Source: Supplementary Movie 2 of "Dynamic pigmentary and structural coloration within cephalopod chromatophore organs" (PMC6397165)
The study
The authors film skin of the squid Doryteuthis pealeii and analyse the proteins and pigments of its chromatophores, to learn how these organs handle light. A chromatophore has a central pigment cell that radial muscles pull out into a flat coloured disc; it shrinks again when they relax. Chromatophores are yellow, red or brown. Other cells, the iridophores, lie deeper in the skin and reflect light.

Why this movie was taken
It is part of the basic optical description of chromatophores. It shows an excised patch of adult skin, still on the white mantle muscle, with the outermost (hyaline) layer removed. No dye or label is used; colours are those seen in visible light. A light pipe about 6 mm wide is swept by hand through an estimated 10-20 degrees. Single view, with black bars above and below. Frames are about 0.03 s apart; no clock or scale bar is visible in the frames supplied.

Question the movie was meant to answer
How does the appearance of each colour of chromatophore depend on the direction of the light and on the chromatophore's size and shape?

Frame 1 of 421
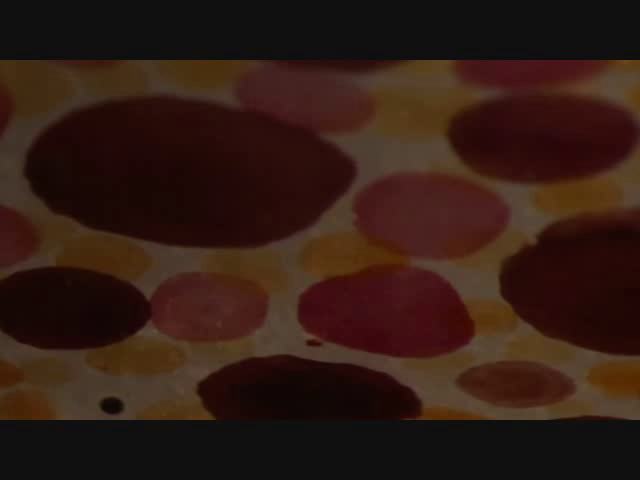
Squid skin here is a layered set of colour organs. Each chromatophore is a pigment cell whose elastic sac of granules, known from other work to contain ommochromes, is ringed by radial muscles under motor-nerve control. Contraction spreads the sac into a thin disc, and elastic recoil shrinks it when the muscles relax.

Most of the chromatophores in this patch are now expanded: broad brown and red discs lie among smaller, paler yellow ones. Fine scallops along some brown margins probably mark where radial muscles pull. The small dense dot and the tiny red fleck nearby are probably retracted chromatophores, their pigment packed into a compact spot. Brown discs block most light, whereas some red ones are translucent, and their colour deepens to orange-brown where they overlap yellow neighbours. Stacked cells therefore filter light in series, above pale tissue that probably returns some of it.

Sweeping the light tests whether pigment absorption is the whole story. Absorption alone should change little with light direction, whereas reflection from ordered structures should brighten or shift colour with angle. No chromatophore shows a clear iridescent reflection yet, but the whole image is dim, probably a fade-in, so weak reflection cannot be excluded.

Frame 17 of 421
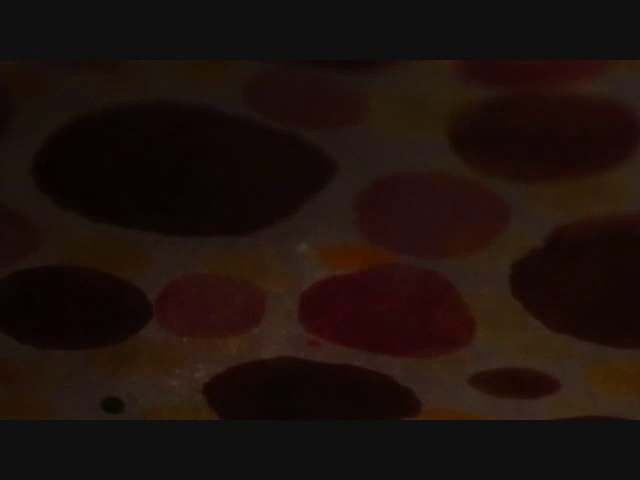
Several chromatophores are partly retracting, each on its own, within about half a second. The small, pale reddish cell beside the lowest brown disc loses nearly half its area. The yellow cell wedged between two red discs narrows, and the largest brown disc draws in modestly, while the central red discs hardly change. This selectivity argues against whole-patch movement or defocus, and fits radial muscles relaxing separately and letting the elastic sacs recoil. Spontaneous muscle or residual nerve activity is possible; the movie cannot say which, or whether light matters.

As they shrink, the yellow cell deepens to orange and the reddish one darkens, even before the strongest dimming, as expected when the same pigment is packed into a thicker sac.

The patch darkens overall, so my fade-in suggestion looks wrong; the light is probably moving away. Meanwhile, fine glints appear between chromatophores. Such directional reflection could come from iridophores or the wet surface, and no chromatophore clearly shines yet.

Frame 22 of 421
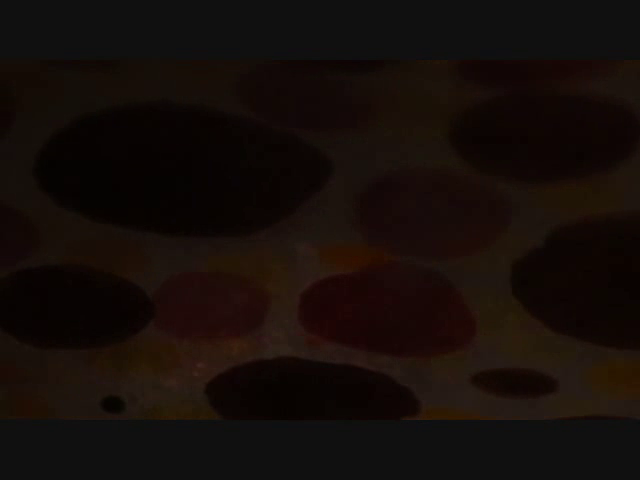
Two neighbouring sacs now go opposite ways in these 0.17 s. The small reddish cell beside the lowest brown disc has almost stopped shrinking, so its faster retraction was a brief episode. The pale red cell touching the left brown disc meanwhile expands by nearly a fifth, regaining what it had lost, while the largest brown disc narrows by a trace. These separate timings fit independent radial muscles, although soft edges in this dim light make the small changes tentative.

The largest, left and lowest brown discs approach black and the upper right one keeps only a deep reddish tint, while yellow cells and the pale tissue between chromatophores stay faintly visible. This is expected from dense pigment absorbing most of the remaining light; the darkening here need not mean more pigment packing. The upper red discs fade more than the lower one, probably because illumination is uneven. The glints between cells fade too, consistent with directional reflection, though overall dimming could suffice. No chromatophore sheen is evident.

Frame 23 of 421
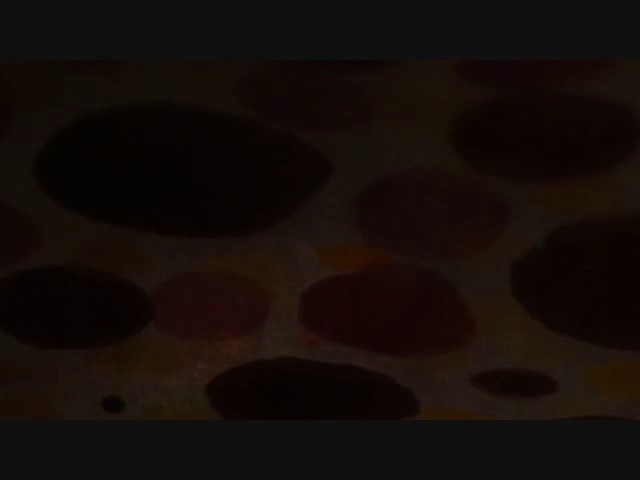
The chromatophores hold their shape over this 0.03 s step. The outlines of the small reddish cell, the largest brown disc and the pale red cell all match the previous frame, so the retraction of the first two has paused, with muscle pull and elastic recoil probably near balance. One frame is too short to tell whether the pale red cell has finished expanding.

Brightening the frame shows that pigment still filters the little light left. The upper right brown disc keeps a deep reddish tint, whereas the largest, left and lowest ones are nearly black, as expected of denser or thicker pigment. The pale red cells stay translucent, while the narrowed yellow cell is a saturated orange, consistent with its packed pigment.

Glints persist too, clustered in the tissue between the pale red cell and the lowest brown disc. Iridophores or wet surface could produce them. No chromatophore shows a distinct sheen, but at this light level a weak one could be missed.

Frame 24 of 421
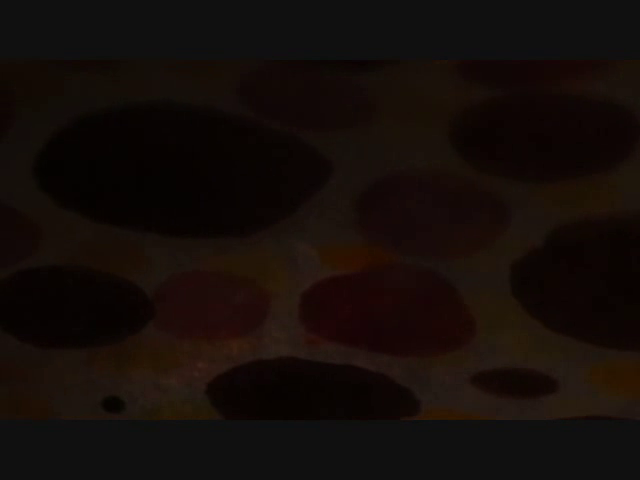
The chromatophores hold still over this further 0.03 s step. The small reddish cell keeps its area, the brown disc above it keeps its notched margin, and the largest brown disc and pale red cell keep their outlines. Any remaining recoil is too slow to see at this interval, so the sacs are probably near a balance between muscle pull and elasticity, although a balance this brief could also be a pause.

With cell shape constant, any small difference in brightness is better assigned to the light than to pigment movement. The ranking of the cells is unchanged: brown sacs are nearly black, red ones pass a little long-wavelength light, and the packed yellow cell stays orange, as pigment absorption predicts. Faint glints remain beside the lowest brown disc, in the tissue between cells. No chromatophore sheen is visible, but this light is too weak to rule one out.

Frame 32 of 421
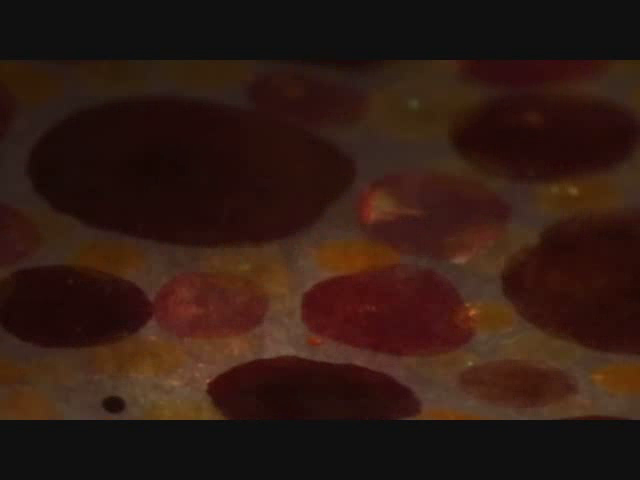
Radial muscles are probably pulling again on the same sacs that had recoiled. Over about 0.27 s the small reddish cell roughly doubles in area and pales as its pigment spreads thinner. The largest brown disc then lengthens, and the yellow cell between the red discs widens slightly. The earlier standstill was therefore a turning point. The small cell widens before most of the light returns, so brightening alone cannot explain it. Spontaneous muscle cycling seems likely, but a light response remains possible.

As the light returns, bright patches appear within chromatophore outlines. The upper red disc lights up at one end and along its opposite lower edge, the lower red disc sparkles where it meets a yellow cell, and small points shine on yellow cells. The red discs keep nearly the same shape, so pigment redistribution is an unlikely cause. Such local, abrupt brightening suggests directional reflection, perhaps from structures within or around the sac, though wet-surface glare or iridophores seen through pigment remain possible. Brown discs mostly regain a dull red tint.

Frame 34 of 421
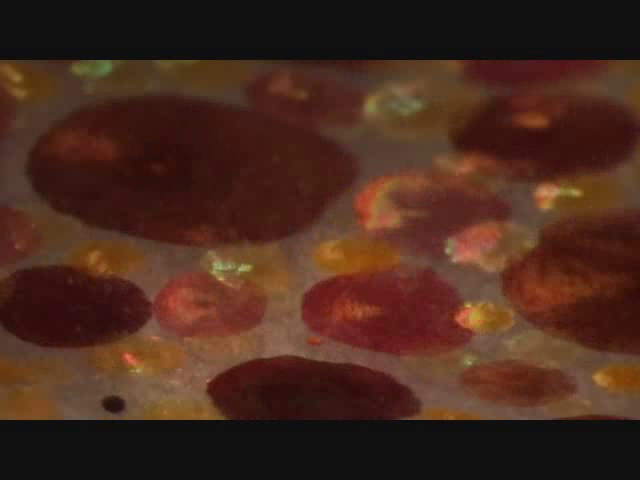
Chromatophores of all three colours now reflect light directionally, so absorption by pigment is not their whole optical behaviour. Over about 0.07 s most outlines barely change, yet sheen spreads on them much faster than the general brightening, which points to light angle rather than muscle action.

Yellow cells carry green to gold glints. The one beside the lower red disc lights across much of its area although it has just recoiled to a small oval, so a sac need not be spread to reflect. Red cells shine orange to pink, and brown discs show dimmer rusty patches, streaked in the one at the right. At the upper red disc's margin, colour passes from orange-red to yellow-green inward, suggesting interference that varies with local thickness or tilt over the curved sac.

Most sheen lies on chromatophores while the tissue between stays mostly matte, and its colours argue against simple wet-surface glare. The source is probably layered material in or around the sac, perhaps tinted by its pigment. Deeper iridophores seen through pigment are now less likely, but not excluded.

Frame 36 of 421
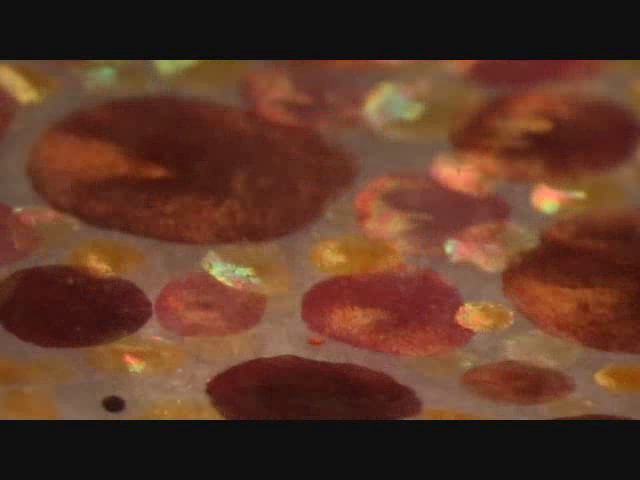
Brown chromatophores now join the reflection strongly, and the sheen follows their own anatomy. Over about 0.07 s, mostly in the second half, a coppery wedge on the largest brown disc sharpens and points to its centre, while a grainy sheen spreads along its lower half. The upper right brown disc gains streaks of gold. Outlines barely change, so muscle action is unlikely to be responsible.

The reflection is also shifting between sites: the lower red disc lights along its lower margin, whereas the upper red disc's banded edge and the pink patch beside it dull. Gains and losses together cannot come from overall brightening; they fit surfaces of different tilt meeting the moving light in turn. The left and lowest brown discs stay matte, perhaps because they are tilted differently.

A wedge aimed at the sac's centre suggests radially arranged folds or sheath cells over the sac, and further weakens the case for deeper iridophores. The coppery tint may be structural, pigment-filtered, or both.

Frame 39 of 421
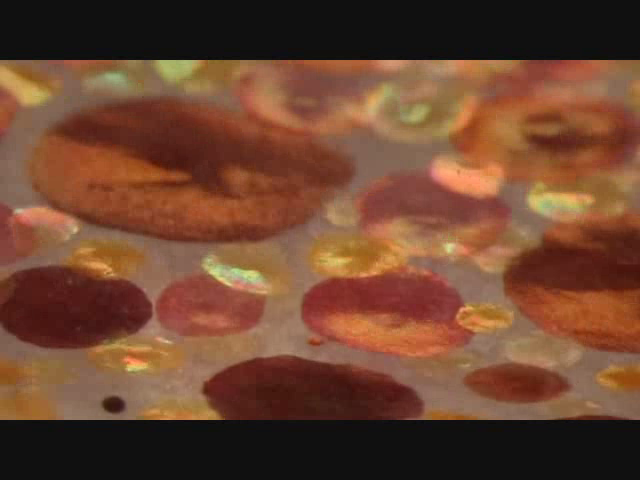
The expanded chromatophores are turning more of their surface into reflector as the light moves, and the yellow cells now show the clearest iridescence. Over about 0.1 s, the patch on the yellow cell between the two right-hand brown discs widens and shifts from pink to yellow-green. Pigment absorption alone would not change hue this way; interference in layered structures would. The cell is also spreading, its pigment paling as the patch grows, and the yellow cell between the red discs opens too. Muscle may therefore share in the change, by stretching or tilting the layers, and different layers lighting in turn could contribute.

On the largest brown disc, the coppery wedge broadens and the lower sheen spreads past the centre, crossed by fine dark lines that support radial folds or cell borders. The upper right brown disc lights around most of its margin, leaving a dark core, probably because its curved surface varies in tilt. The left and lowest brown discs stay matte, as does the compact dark dot.

Elsewhere the small reddish cell narrows again while the lowest brown disc widens a trace. Neither explains the spread of sheen on the brown discs, where light angle is the better cause.

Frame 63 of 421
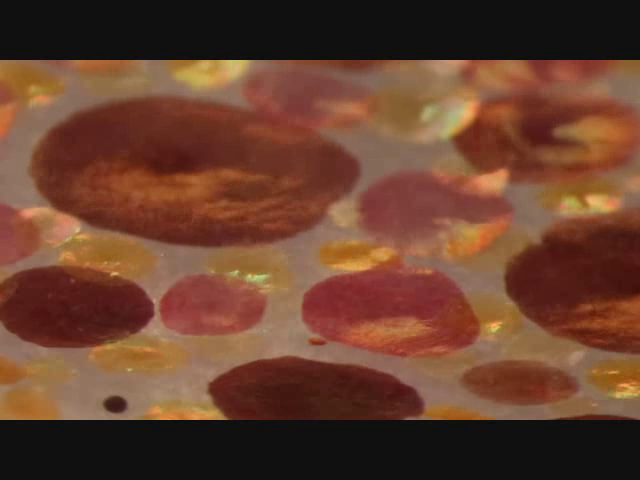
Yellow sacs spread and shine first, then reflection retreats to fewer facets while the chromatophores run through another cycle. Early in these 0.8 s, the yellow cells above the lower red disc and above the left brown disc open and fill with gold and green glints. The small reddish cell narrows, then re-expands and pales within about 0.2 s. The largest brown disc narrows by about a tenth and springs back later. The small cell also led at the previous re-expansion, so radial muscles seem to cycle repeatedly, each on its own schedule. The yellow cell above the lower red disc then retracts late and deepens to orange as its pigment packs.

Sheen fades most in the last quarter second, although the matte tissue between cells stays about as bright, so the reflected light is leaving the view by angle. The largest brown disc loses its wedge and keeps fine coppery streaks near its centre, even as it re-expands. The yellow cell between the right-hand brown discs turns from green to pink and gold as it narrows, again suggesting interference, though newly lit facets could contribute. Left and lowest brown discs remain matte.

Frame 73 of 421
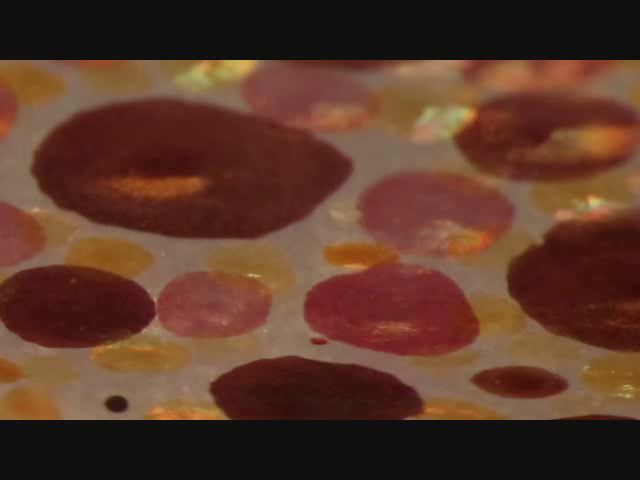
The light is leaving most reflecting facets while neighbouring chromatophores move on different schedules. Over 0.33 s the small reddish cell retracts steadily, losing about 40% of its area and darkening as its pigment packs. The pale red cell touching the left brown disc instead expands by about 40% in the first 0.17 s, then begins to retract, ending about a quarter larger than it began. This opposition, followed by a separate turning point, strengthens the case for independent radial muscles over whole-patch movement.

On the largest brown disc, the outer coppery streaks fade first, while its outline is nearly steady; the sac narrows only later, its outer end becoming pointed, so retraction did not cause most of that loss. A compact copper bar remains beside the dark centre, perhaps on a sloping central fold that still faces the light.

The upper red disc loses a pale patch at its margin abruptly, revealing an intact round pigment outline. A patch so pale that it hid the red probably came from a reflector above the pigment, which argues further against deeper iridophores.

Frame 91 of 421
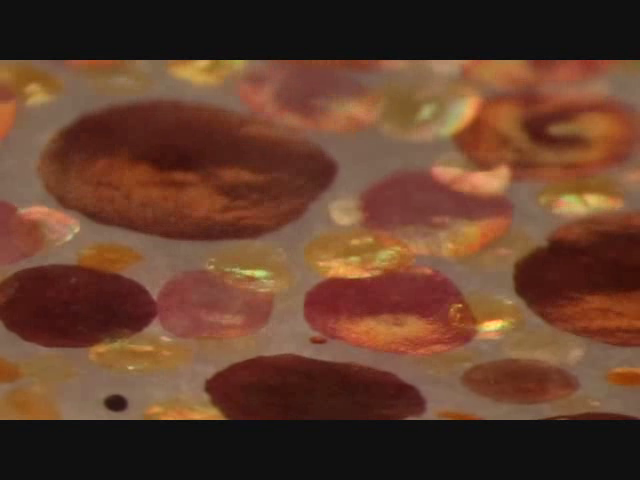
Muscle action and light direction both control reflection here, and this interval partly separates them. Early on, while sheen elsewhere barely changes, the yellow cell beside the small reddish cell retracts to a compact orange spot and loses its glints. The yellow cell above the lower red disc then expands and pales, gaining gold glints before the patch-wide return of sheen. Spreading a yellow sac thus probably flattens or exposes its reflecting surface, although local light changes could contribute. The small reddish cell also re-expands rapidly, continuing its cycle.

In the last fifth of a second, sheen jumps across many cells whose outlines are nearly fixed, so the light has swung back. The largest brown disc regains copper over its lower half despite having narrowed, and the upper right brown disc lights as a ring around its dark core. The pale patch at the upper red disc's margin returns in the same place, hiding pigment again, as expected of a fixed, tilted reflector above it. Left and lowest brown discs stay matte, so expansion alone does not guarantee sheen.

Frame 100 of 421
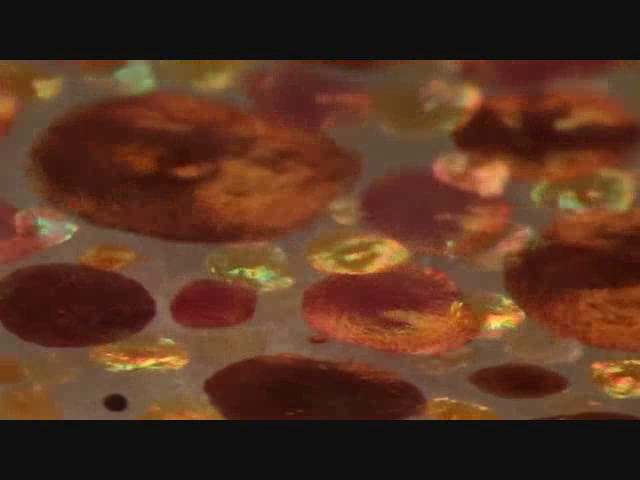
Radial muscles and light direction are changing the patch together over these 0.3 s. The pale red cell touching the left brown disc loses nearly half its area, mostly in the first 0.2 s, and turns deep red as its pigment packs. The small reddish cell also retracts and darkens, while the largest brown disc expands by roughly a fifth, so neighbouring sacs remain independently driven. The yellow cell that had shrunk to an orange spot beside the small reddish cell rapidly re-expands and regains glints, strengthening the link between spreading and reflection, although the moving light could contribute.

On the largest brown disc, copper swings around the dark centre from the lower half to one side, as a curved or radially folded reflector would do as the light moves. A dark band now crosses the upper right brown disc's ring. The yellow cell between the right-hand brown discs turns from pink-gold to green, further supporting interference. The lowest brown disc gains a faint rusty rim, so it is not wholly matte.

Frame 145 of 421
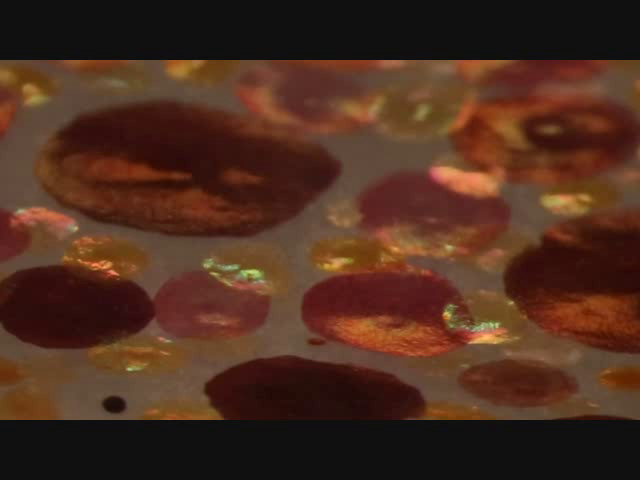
Radial muscles keep cycling individual sacs, and over these 1.5 s the yellow cells show that sac spreading helps switch reflection on. The yellow cell above the lower red disc shrinks within about 0.25 s and loses its gold glints while the red disc beneath keeps its sheen; they return as it re-expands. The yellow cell above the left brown disc stays a matte orange spot, then spreads late with orange glints, while the one beside the small reddish cell retracts and goes dull. Spreading probably flattens or unfolds a reflector tied to the sac. The pale red cell doubles in area, collapses by half and re-expands, then pulses once more weakly. Its peaks are about 0.6 s apart, while those of the small reddish cell are about 1 s apart, so each has its own rhythm.

Sheen on the large discs shifts more gradually, as the moving light would produce. The largest brown disc regains a copper wedge pointing to its centre, like the earlier one, supporting a fixed reflecting structure. The lower red disc is now lit only in its lower half. Green glints cross red pigment where yellow cells overlap the lower red disc and pale red cell, suggesting these reflectors lie above it.

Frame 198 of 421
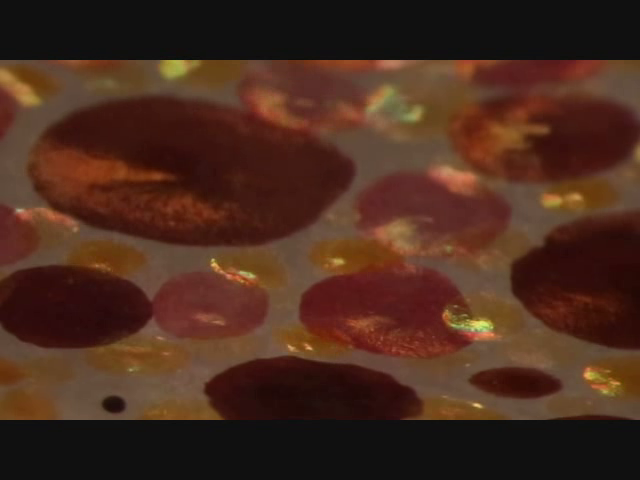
Radial muscles now reveal that the tiny red fleck beside the lower red disc, earlier only probably a chromatophore, is a fully retracted yellow one. Within about 1.8 s it opens into a yellow-orange disc, collapses to the fleck, and opens again with gold glints, so one pigment looks dark red or yellow depending on packing. The far-right yellow cell, a matte orange spot, also gains green and orange glints as it spreads. The yellow cell above the left brown disc retracts, then re-expands but ends nearly matte, so spreading permits sheen but light direction must also suit.

The yellow cell between the right-hand brown discs turns green twice when broadest and gold-orange when narrower. This repetition suggests that stretching thins or tilts its reflecting layers, though packed pigment could filter out green, so earlier hue shifts need not reflect light angle alone. Meanwhile, sheen leaves one side of the upper right brown disc, and the upper red disc's pale patch dims, as the moving light would produce.

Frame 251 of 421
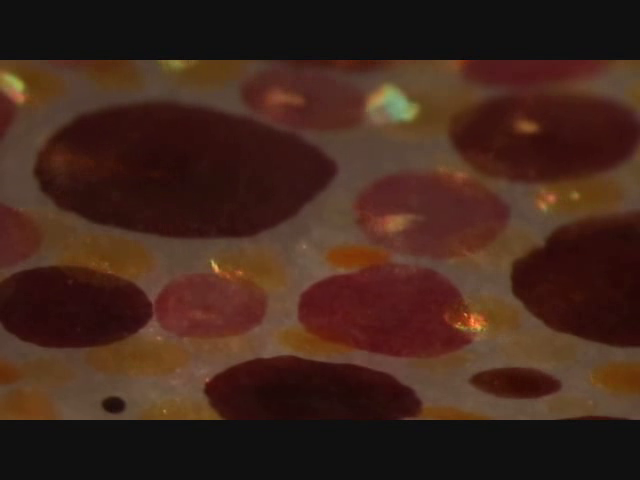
Radial muscles keep cycling while the light first strengthens the reflection and then leaves. The small reddish cell expands and retracts twice in about 1.8 s, so its cycle is about 0.9 s. The largest brown disc also narrows, re-expands and narrows, though it was broad when the small cell was compact, so they are not simply synchronized.

Early on, the yellow cell above the lower red disc retracts to a matte orange spot and stays there. Sheen then rises on its neighbours: copper spreads over the largest brown disc's lower half while that disc is still narrow, and the red discs brighten although the tissue between cells hardly does. This points to a swing of the light. In the last half second, the largest brown disc loses most of its copper while still broad. The tiny fleck opens, closes and reopens, ending as an open but matte yellow disc. Spreading therefore permits sheen but cannot ensure it.

The yellow cell overlapping the lower red disc flashes pink, then yellow-green, with glints along its rim, before its reflection shrinks to orange points. This iridescence covers red pigment, again placing the reflector above it. The yellow cell between the right-hand brown discs again turns green twice, when its bright patch is broadest.

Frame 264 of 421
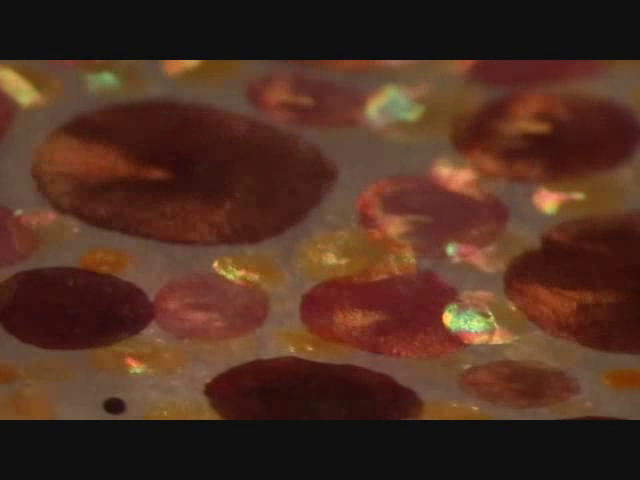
Radial muscles are expanding several sacs just as the light swings back, and the order of events separates the two. Within about 0.2 s the small reddish cell nearly doubles in area and pales. The yellow cell above the lower red disc also opens from its orange spot and stays nearly matte at first; gold glints follow as light returns, so spreading probably prepares a reflector that still needs the right angle. Meanwhile, the yellow cell above the left brown disc packs into an orange spot, showing separate muscle control.

The largest brown disc regains its copper wedge, pointing to the centre as before, while still narrowed; it only begins to widen afterwards, so muscle action did not start this reflection.

The yellow cell overlapping the lower red disc runs from orange through yellow to green, mostly before the general brightening, supporting tunable interference. The one between the right-hand brown discs turns green, then mostly pink while its bright patch is broad, weakening my link between breadth and green: tilt probably matters too.

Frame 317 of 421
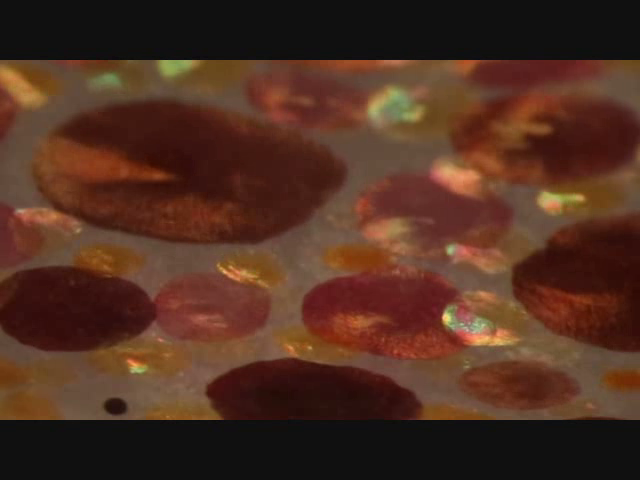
Radial muscles drive most changes over these 1.8 s or so. Light direction seems nearly constant, because the largest brown disc keeps its copper wedge in place and the matte tissue stays similarly bright. This makes a useful control. The yellow cell above the left brown disc opens from a matte orange spot, fills with pink, gold and green glints, then shrinks and loses nearly all of them. The far-right yellow cell does the same. Spreading thus switches on reflection with little help from moving light, probably by flattening layers attached to the sac.

The small reddish cell retracts and re-expands twice, keeping its period near 0.9 s. The largest brown disc also cycles, but slips out of phase with it, as separate muscle control predicts. Its far end gains sheen when broad, while the wedge persists throughout, so that facet is anchored and tolerates stretching.

The yellow cell between the right-hand brown discs twice turns greenest when broadest. It still looks yellow-green when narrower at the end, so breadth affects its hue without fixing it. Left and lowest brown discs remain matte.

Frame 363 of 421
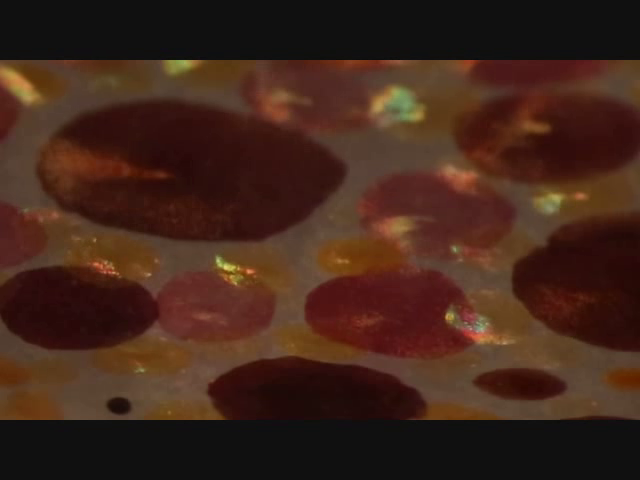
Spreading of the yellow sacs now switches on reflection even as the light leaves, which sharpens the separation of the two controls. The yellow cell above the left brown disc shrinks to a nearly matte orange spot, then spreads late with pink and gold glints. The one above the lower red disc opens and gains a small gold glint. Both brighten in the last quarter second or so, while nearly steady brown and red discs lose sheen: copper fades along the lower red disc and the right-hand brown disc, and the largest brown disc's wedge thins to a streak. General brightening therefore cannot explain the yellow glints, though a local change of tilt could contribute.

Radial muscles also open the far-right yellow cell briefly, with gold glints, before it packs again. The small reddish cell narrows twice about 0.9 s apart, matching its earlier period. The yellow cell between the right-hand brown discs turns pale green at both those times and gold-orange between, again greenest when its bright patch is broadest.

